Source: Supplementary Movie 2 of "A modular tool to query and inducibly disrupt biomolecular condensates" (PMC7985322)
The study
The authors use rapamycin, which makes FRB and FKBP domains bind each other, to recruit a second protein to a condensate-forming protein in living cultured cells, and test what this does to the condensates.

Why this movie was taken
HEK293T cells overexpress the RNA-binding protein FUS tagged with EGFP and two FRB domains (EGFP-FRB-FUS-FRB), at levels meant to drive condensate formation. They also express FKBP fused to a non-fluorescent mCherry mutant, mCh(K70N)-FKBP, which cannot be seen. It is a control version of the experiment: with a dark mCherry, energy transfer from EGFP to mCherry should not affect EGFP brightness. Single panel, EGFP channel only, in greyscale: brighter means more tagged FUS. Rapamycin (333 nM) is added at 0 s. Printed labels read "Pre Rap" at first and "+ Rap" later; the clock runs from -15 s to 570 s over 40 frames, so about 15 s apart. Spinning-disk confocal. No scale bar is shown.

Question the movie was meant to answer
Does the distribution of EGFP-tagged FUS in the cells change after rapamycin is added and, if so, how, when and in which cells?

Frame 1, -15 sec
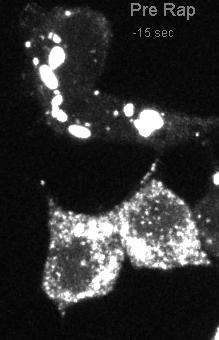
FUS is an RNA-binding protein that normally resides mostly in the nucleus. In other work, its disordered prion-like and arginine/glycine-rich regions make weak multivalent contacts with each other and with RNA, so above a threshold concentration it separates into condensates that exchange molecules with a surrounding dilute pool. Here overexpression pushes tagged FUS past that threshold before any drug is present, and the cells have partitioned it in two ways.

The upper cell or cells hold most of their FUS in a few large, rounded cytoplasmic bodies amid a dim dilute pool. Their smooth outlines, with some touching or lobed, suggest fusion or clustering of liquid-like droplets, though a still frame cannot show fluidity. The two lower cells instead pack their cytoplasm with innumerable small puncta and some larger clumps, reaching into thin processes. Each surrounds a dimmer oval, probably the nucleus, with only scattered puncta, so much of the FUS is cytoplasmic. Expression level, age or material state could explain the difference; saturated signal hides the largest bodies' interiors.

Rapamycin will couple the unseen mCh(K70N)-FKBP to the FRB domains flanking FUS. The test is whether loading FUS with this partner dissolves, grows or rearranges these assemblies, without energy transfer confounding EGFP brightness.

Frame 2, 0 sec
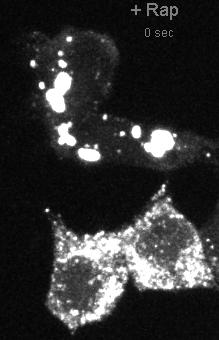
FUS has not yet visibly responded to rapamycin, which is only now being added. The drug must still cross the membrane and bridge FKBP to FRB before recruitment can affect the condensates. The upper cells keep their few large bodies and dim dilute pool, and the lower cells keep their dense cytoplasmic puncta around a dim nuclear region, so the two starting states persist.

The paired large bodies in the uppermost cell now touch broadly, with their centres roughly a seventh closer than before. They could have been pushed together, but a slightly different optical section is at least as likely, since the whole field jumped as drug was added; one frame cannot show fusion. The same focal change could explain why the right lower cell has fewer bright puncta over its nucleus and why clumps beside the left cell's nucleus now look like a continuous patch. Short-range movement of the puncta could also contribute. Neither change establishes dissolution or coalescence, so this frame is a better post-addition baseline.

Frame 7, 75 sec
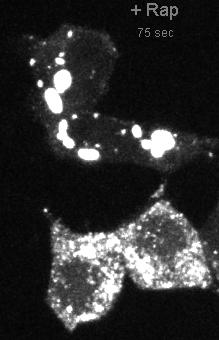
The FUS condensates have not dissolved by 75 s, but they are moving and rearranging within each cell. In the uppermost cell, the paired large bodies draw back to their original spacing by about 30 s and meet at a narrower contact, one rounder and the other a smooth ellipse, so their broad contact was not fusion. The irregular cluster below them becomes a smooth, bent chain, mostly by 30-45 s. This could be liquid-like relaxation or lobes turning and leaving the optical section. The dilute pool stays dim, so there is no sign that large bodies are releasing much FUS.

In the lower cells, the nearly continuous bright band beside the left nucleus gives way to a smaller patch and more separate puncta, with similar breaks along that cell's flank. Clumps may be loosening as rapamycin recruits FKBP, but ordinary shuffling of puncta or a focus shift could do the same. The puncta remain abundant and both nuclear regions stay dim, so dispersal is not established.

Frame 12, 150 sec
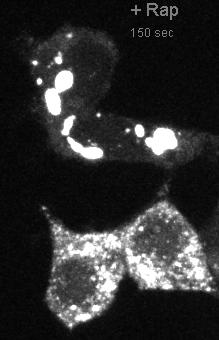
FUS begins to enter the dilute pool late in this interval. In the upper cells, the diffuse cytoplasm is steady until about 105 s, then brightens by roughly 15-20% by 135-150 s while the nuclear regions stay unchanged. A focus shift would hardly brighten cytoplasm alone in both cells, so this is probably the first release after rapamycin recruits FKBP, though it is small. The lower cells still hold abundant shuffling puncta, and the left cell's bright band is more broken up. Fewer puncta lie over both nuclear regions and the bridge above the right lower cell fades; some may be dissolving, but movement out of focus could do the same.

The large bodies are meanwhile exchanging neighbours. The bent chain pulls apart by about 105 s, and its lower segment then meets the elongated body beside it, forming one tapered, continuous-looking structure from about 120 s. It has not rounded up by 150 s. Liquid bodies that had truly merged would tend to round, so this is either slow, viscous coalescence or simply bodies pressed together, with saturation hiding any boundary. The paired bodies also stay joined at a narrow neck without merging.

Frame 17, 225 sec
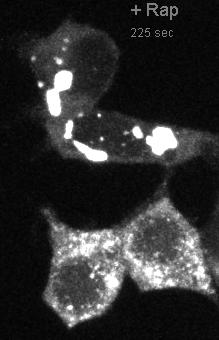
FUS is now clearly leaving its smaller condensates and entering the dilute pool. In the upper cells, small bodies dim while the diffuse cytoplasm brightens by about a quarter in the uppermost cell and about half in the elongated one. Their nuclear regions brighten far less and stand out as dark. In the lower cells, the brightest punctate area roughly halves, most clearly in the right cell, while a clump beside the left nucleus stays bright. The spaces between those puncta stay about as bright as before. Blur from crowded neighbours probably hid how dim they were, so puncta loss, not visible filling of gaps, is the evidence there. The rise in the upper cells is hard to explain by focus drift.

Rapamycin-bound FKBP partner probably makes FUS more soluble or hinders its self-contacts, raising the concentration needed for condensation; in other work, a soluble protein fused to FUS prevents its phase separation (PMC7881136). The large bodies persist, though the elongated ones look slimmer; with less surface per volume, they should shrink more slowly. The tapered body still has not rounded, which favours a viscous or partly solid state. Released FUS stays mainly cytoplasmic.

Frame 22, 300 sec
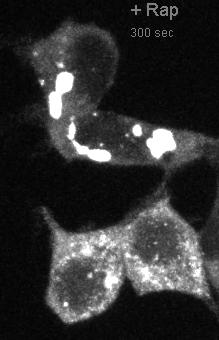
FUS keeps moving from small condensates into the dilute pool. In the upper cells, several small bodies fade or vanish as the diffuse cytoplasm gains about another fifth. In the lower cells, puncta lose further contrast and the cytoplasm becomes more uniform, rather than measurably brighter, first around the upper side of the right nucleus and in the left cell's upper process, while coarser clumps beside both nuclei persist. A dimmer neighbour beside the right cell, which began with separate puncta, also now holds a mostly even haze, though more of it has come into view. Small condensates probably go first because of their high surface-to-volume ratio. A few specks over the right nucleus come and go, so they are probably puncta moving through focus. The nuclear regions stay comparatively dark, so released FUS is not obviously entering the nucleus.

The large bodies lose little area, though saturation could hide internal loss. The tapered body develops a waist by 285-300 s and its thin end meets the narrowing rod above. This weakens the earlier coalescence reading: its parts were probably adhering, and may now be eroding at their contact or simply turning.

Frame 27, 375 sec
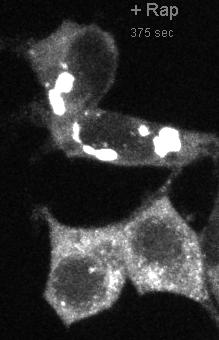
FUS dissolution now reaches the coarser clumps in the lower cells, while the large bodies in the upper cells still resist. The big clump beside the left nucleus stays compact until about 345 s, then dims and breaks into a grainy patch by 360-375 s as the surrounding cytoplasm becomes more even. Because this clump outlasted most neighbouring puncta, its loss fits size-dependent erosion, though it could partly have moved out of focus. The right cell's puncta blend further into diffuse signal and its nuclear specks disappear. Both nuclei remain dimmer than the cytoplasm, now with clearer borders, so released FUS is still mainly cytoplasmic.

In the upper cells, the dilute pool still rises and small bodies along the upper cell's edge fade, but the large lobed cluster and the paired bodies keep nearly the same area. The rod and tapered body exchange a fragment: the tapered body's thin tip narrows into a separate bead by 315-330 s, joins the rod by 345 s as a bent tail, and is nearly parted from the tapered body by 375 s. This favours weakly held units over coalescence, though turning could expose a boundary already there. Rounded dark patches in the cytoplasm, such as below the rod, are probably organelles that exclude the dilute FUS.

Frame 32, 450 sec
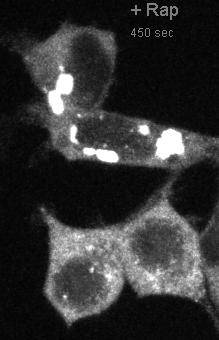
The lower cells have now moved most of their visible cytoplasmic FUS into the dilute pool. In the right cell, the cytoplasm above and beside the nucleus becomes a nearly even haze, leaving grainy patches mainly below it. The process above this cell loses its puncta but keeps diffuse signal, which fits dissolution better than puncta simply leaving focus. Two specks over the left nucleus survive, so small size alone does not predict loss; they may differ in composition or accessibility to FKBP, or be nuclear. Both nuclei stay dimmer than the cytoplasm.

The upper cells' large bodies still keep most of their area, and the uppermost cell's dilute pool stops rising at about 405 s, so its release and loss may be nearing balance. The tapered body's waist fluctuates, then narrows by 450 s to about half the width of its smaller lobe, while its gap from the rod widens. This supports the adhesion reading: weak contacts probably fail before the bodies themselves dissolve, although turning could expose the boundary. The big cluster stays irregular instead of rounding, consistent with a viscous or partly solid interior.

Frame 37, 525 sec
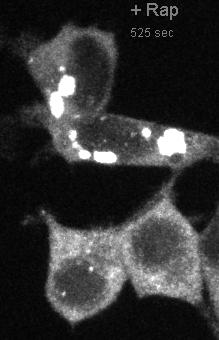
The FUS bodies in the lower upper cell now come apart into smaller units, while dissolution in the bottom cells approaches completion. The tapered body's two lobes separate with a clear gap from about 495 s, which supports weakly joined parts. The rod beside them pinches over 465-495 s into two beads, the lower and smaller one coming close to the freed lobe. FUS is probably being lost fastest at narrow necks, though turning of clustered bodies, or a viscous thread breaking into beads, could look similar. This cell's dilute pool still brightens slowly, so release continues, yet the lobed cluster and the uppermost pair keep nearly the same area.

In the bottom cells, the remaining grains blend further into an even cytoplasmic pool, leaving faint mottling mainly below the right nucleus and beside the left one. The specks over the left nucleus fade and brighten again but are still present, so these few condensates have outlasted most others of their size. The nuclei stay dimmer than the cytoplasm, so released FUS shows no obvious nuclear import.

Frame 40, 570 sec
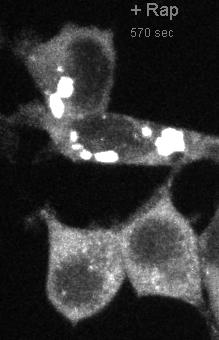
FUS redistribution in the lower cells has nearly levelled off. The cytoplasm stays an even, bright dilute pool, with residual grains beside the left nucleus and below the right one. The two specks over the left nucleus dim together at 540 s and partly return, so they are probably still intact and moving through focus; whether they resist the partner or are only slow remains open. Both nuclei remain dimmer than the cytoplasm.

In the lower upper cell, the small middle bead separates from the bead above by 555 s and lies closer to the next lobe at 570 s. The tapered body's two former lobes almost touch again at 540-555 s without merging, which favours separate, weakly adhering units. The large lobes and cluster barely change, so dissolution remains incomplete there.

Overall, recruiting FKBP probably shifted FUS from condensed to dilute, beginning at about 120-150 s and plain after 180 s, with size, expression or material state setting the rate. Because the mCherry is dark, energy transfer should not explain the change, although this movie has no drug-free comparison.

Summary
Overexpressed FUS separates into condensates that probably exchange molecules with a dilute pool. Before rapamycin, the two lower cells hold dense cytoplasmic puncta and clumps, whereas the upper cells hold a few large bodies in a dim cytoplasm. Rapamycin couples unseen FKBP to the FRB domains flanking FUS, probably raising the concentration FUS needs to stay condensed.

Through 105 s the bodies mainly shift and rearrange. At 120-150 s the upper cells' diffuse cytoplasm starts to brighten, and it reaches about 2.5-3 times its starting level by the end. The lower cells' puncta fade sharply from about 150-180 s. Their cytoplasm evens out, without a measurable brightening of the crowded spaces between puncta. By 360-375 s this reaches the big clump beside the lower left nucleus. The lower cells are nearly even by 450 s and level off by 570 s with residual grains.

In the upper cells most small bodies vanish, but the large bodies keep most of their area. In one cell, a rod and a tapered body exchange a fragment at 315-345 s and divide into beads by about 495 s.

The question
Yes: after rapamycin, tagged FUS moves from condensates into the diffuse cytoplasmic pool. Compare -15 and 75 s, with puncta abundant, against 300, 450 and 570 s. The shift begins at about 120-150 s, is plain after 180 s, and is nearly complete in the two lower cells by 450-570 s. In the upper cells it is incomplete: the dilute pool levels off at about 405 s in one and still rises slowly in the other.

The movie answers how, when and where clearly, but the cause only partly. Dark mCherry makes energy transfer an unlikely explanation, and the upper cytoplasm brightens while nuclei change far less, which argues against bleaching or focus alone. In the paper's companion movie with visible mCherry, condensates are steady for 80 s before the drug, then fill with FKBP partner and dissolve, which supports recruitment as the cause. However, neither movie has a drug-free or FKBP-free run, few cells are shown, and saturation hides losses inside large bodies.

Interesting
Large bodies barely shrink while the dilute pool around them brightens. The visible small bodies seem to hold too little FUS to supply that rise, so the large ones are probably thinning behind saturation, though condensates outside the optical section could contribute. In the companion movie, large bodies persist in one cell and disperse in its neighbour, although both fill with partner and start with fairly similar partner levels. Poor access is therefore not the whole explanation; FUS amount or material state may matter. Unsaturated volume imaging, with both proteins measured per cell, would test this.

The rod and tapered body split into beads, and touching bodies never round into one. They may be viscous or gel-like units held by weak adhesion, though turning could expose existing boundaries. I am moderately confident. Photobleaching recovery and fast three-dimensional imaging before and after the drug would help.

Released FUS stays mainly cytoplasmic, with nuclei dimmer throughout. FUS normally carries a nuclear import signal at its C-terminus that binds transportin (PMC3466232), so the C-terminal FRB may mask it; slow import or saturated import receptors could also explain this. The exclusion is clear, the mechanism a guess. Moving the tag, measuring transportin binding, and imaging for hours would test it.

